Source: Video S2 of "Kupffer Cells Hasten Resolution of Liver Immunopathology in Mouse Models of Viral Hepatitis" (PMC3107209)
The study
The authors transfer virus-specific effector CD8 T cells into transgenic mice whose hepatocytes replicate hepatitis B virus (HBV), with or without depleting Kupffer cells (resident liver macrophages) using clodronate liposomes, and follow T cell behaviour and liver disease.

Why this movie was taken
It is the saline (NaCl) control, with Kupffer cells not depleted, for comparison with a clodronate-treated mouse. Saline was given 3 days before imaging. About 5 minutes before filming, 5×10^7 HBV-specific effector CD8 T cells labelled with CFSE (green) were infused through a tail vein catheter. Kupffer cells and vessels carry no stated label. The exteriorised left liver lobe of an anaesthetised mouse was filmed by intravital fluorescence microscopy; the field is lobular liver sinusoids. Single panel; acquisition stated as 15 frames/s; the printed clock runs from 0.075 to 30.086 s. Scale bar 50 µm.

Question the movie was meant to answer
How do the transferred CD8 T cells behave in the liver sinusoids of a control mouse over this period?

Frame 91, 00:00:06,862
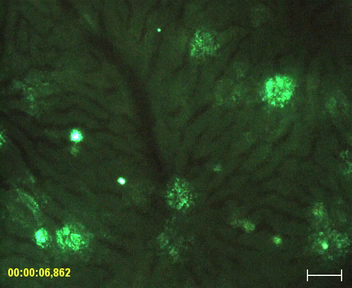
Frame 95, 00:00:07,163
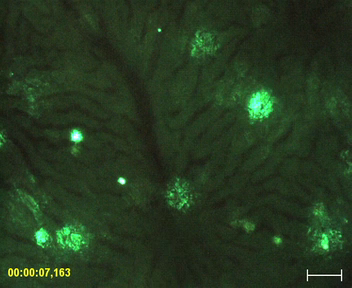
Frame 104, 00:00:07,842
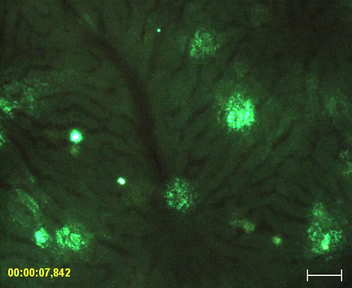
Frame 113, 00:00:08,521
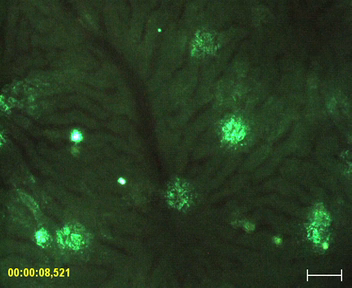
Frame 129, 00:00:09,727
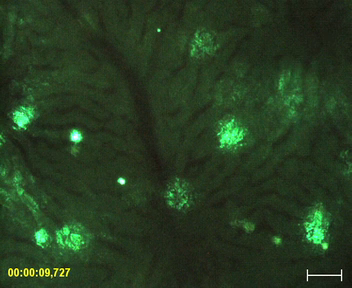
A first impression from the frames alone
One stretch of sinusoid stops two T cells in turn, about 15 s apart. Frames: a labelled cell enters from the far edge at about 6.9 s, passes over a fixed compact body, stalls and creeps by the neighbouring fixed bodies until about 14.85 s, then drains. The field there is clear by about 16.4-17.2 s. A second cell enters from the same edge at about 22.7 s, passes over the same fixed body, slows by 24 s and is still there at the end, within roughly 10-25 µm of the first cell's holding positions. My notes treated these as separate stalls. Because the first cell had gone, overlap of two cells at different depths cannot explain the repeat. Inference: this segment itself may promote stopping, through a narrowing, a branch, an adhesive endothelial patch, a platelet deposit or an unlabelled Kupffer cell. Two events are few, and a shared inlet alone makes a shared route likely.

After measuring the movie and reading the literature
Shared entrance, but not one stopping spot
Two labelled T cells that entered the liver view by the same route did both stall, but the blur pattern of each cell shows that they stalled in different places, and an earlier cell ran through the supposed stopping stretch in under two seconds.

What cannot be tested comes first: vessels, plasma, platelets and Kupffer cells carry no label here, and only three cells were tracked through this inlet. Why any cell stalled is therefore unknown.

The reader's description is largely right. Cell B enters at about 6.3 s, passes over a fixed body, creeps in three holds and drains by about 16 s. The region empties. Cell C enters at 22.7 s by the same edge and is still held at the end. Drift is negligible and no main-movie frames repeat.

The interpretation, one stretch stopping both, fails two tests. First, an earlier cell, A, used the same inlet and crossed the stretch in about 1.8 s, against about 9.2 s for B. So 2 of 3 cells stalled, and where B dwelt did not predict where A slowed.

Second, these cells lie out of focus, and each shows a speckled texture that depends on its place. The texture loses half its correlation within about 4-6 um. B's texture matches A's in 124 of 124 frames, including all three holds, so A went through those very places. C matches at the inlet in 9 of 9 frames, then loses the match over frames 309-311. Once held, it matches in 0 of 80 frames (threshold 0.35), even allowing sideways shifts. The fixed compact body kept its texture, so focus did not change. C left the route A and B took, probably by another branch or depth, which is inferred.

Against a wholly separate site, C's first hold keeps weak similarity, to 0.34, which corresponds to roughly 6-13 um off the route. A small neighbourhood that favours stalling in two branches is therefore not excluded; I give it about 10%. A whole-field pause is unlikely, as image change elsewhere did not fall during the holds.

In Video S3, from a clodronate-treated mouse, one pair of cells does share a path (30 of 30 frames) and slows at the same point, from roughly 125-145 to 30 um/s, before draining; a third cell took another path. A narrowing would suffice, and neither stuck.

The paper reports only the sticking fraction (29% and 27%) and brief Kupffer contacts. Later work reviewed in PMC7527534 names attached platelets as docking sites.

Verdict: two stalls after a shared entrance are real; one stopping place is not supported. With nearly a third of cells sticking, two independent stalls among three cells are unremarkable.

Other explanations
1. One point on one sinusoid stops both cells (about 4%). For: 2 of 3 cells stalled close together in projection. Against: 0 of 80 held C frames match the A/B route; A passed.
2. A small neighbourhood (within about 10-40 um: an antigen-bearing hepatocyte, platelet deposit, Kupffer cell or slow flow reaching two branches) favours stalling (about 10%). For: distance and weak residual similarity. Against: A passed; two events; 29% sticking is enough. Not testable here.
3. A deposit formed after A, or B altered flow so that C was diverted (about 3%). For: order of events only.
4. Whole-field flow pause (about 2%). Against: image change elsewhere was not reduced during the holds (median moving pixels 885, 1203 and 1545 in B1-B3 and 857 in C's hold, versus 793 during A's transit). This measures moving labelled cells, not flow itself.
5. Drift, splices or overlapping cells (1% or less).
Minor extra, compatible with any of these: A (frames 60-62) and C (307-308) both hesitate for about 0.2 s at the same fingerprint just before the routes part (2 of 3 cells). B is not clearly still there. Too few to claim.

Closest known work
Nearest opened: PMC7527534 (review, passages opened). It reports that HBV-specific effector CD8 T cells dock on platelets attached in liver sinusoids, then crawl and arrest at antigen-bearing hepatocytes. Same cells and setting; it already supplies site-dependent stopping. Different: the passages read do not describe successive cells at one place. Left as new: nothing for the main-movie claim; for Video S3, only one pair of cells braking at one place.
PMC3107209 (source, passages opened): counts of adhesion and Kupffer contact; no stop positions found.
PMC5958313 (passages opened): CD8 T cell speed and arrest depend on distance from Listeria foci; crawling over minutes, not flow.
Not available: PMC11630812 (the original platelet-docking paper) and PMC1073691 (NKT patrolling).

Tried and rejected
Distance between centroids as proof of one site: rejected, since these are projections. Shift-tolerant matching to rescue one site: 0.32 or less. Shared A/B dwell profile: Spearman -0.07, so places where B dwelt did not slow A. Drift, splices and repeats in the main movie: excluded. Whole-field pause: no reduction in image change elsewhere, main or S3. A second main-movie place (about x230, y160), where a cell arrives beside an arrested one at about 25 s: textures overlap, so undecided and not claimed. My earlier statement that C stops clearly elsewhere is narrowed: the first hold may be only 6-13 um off the route.

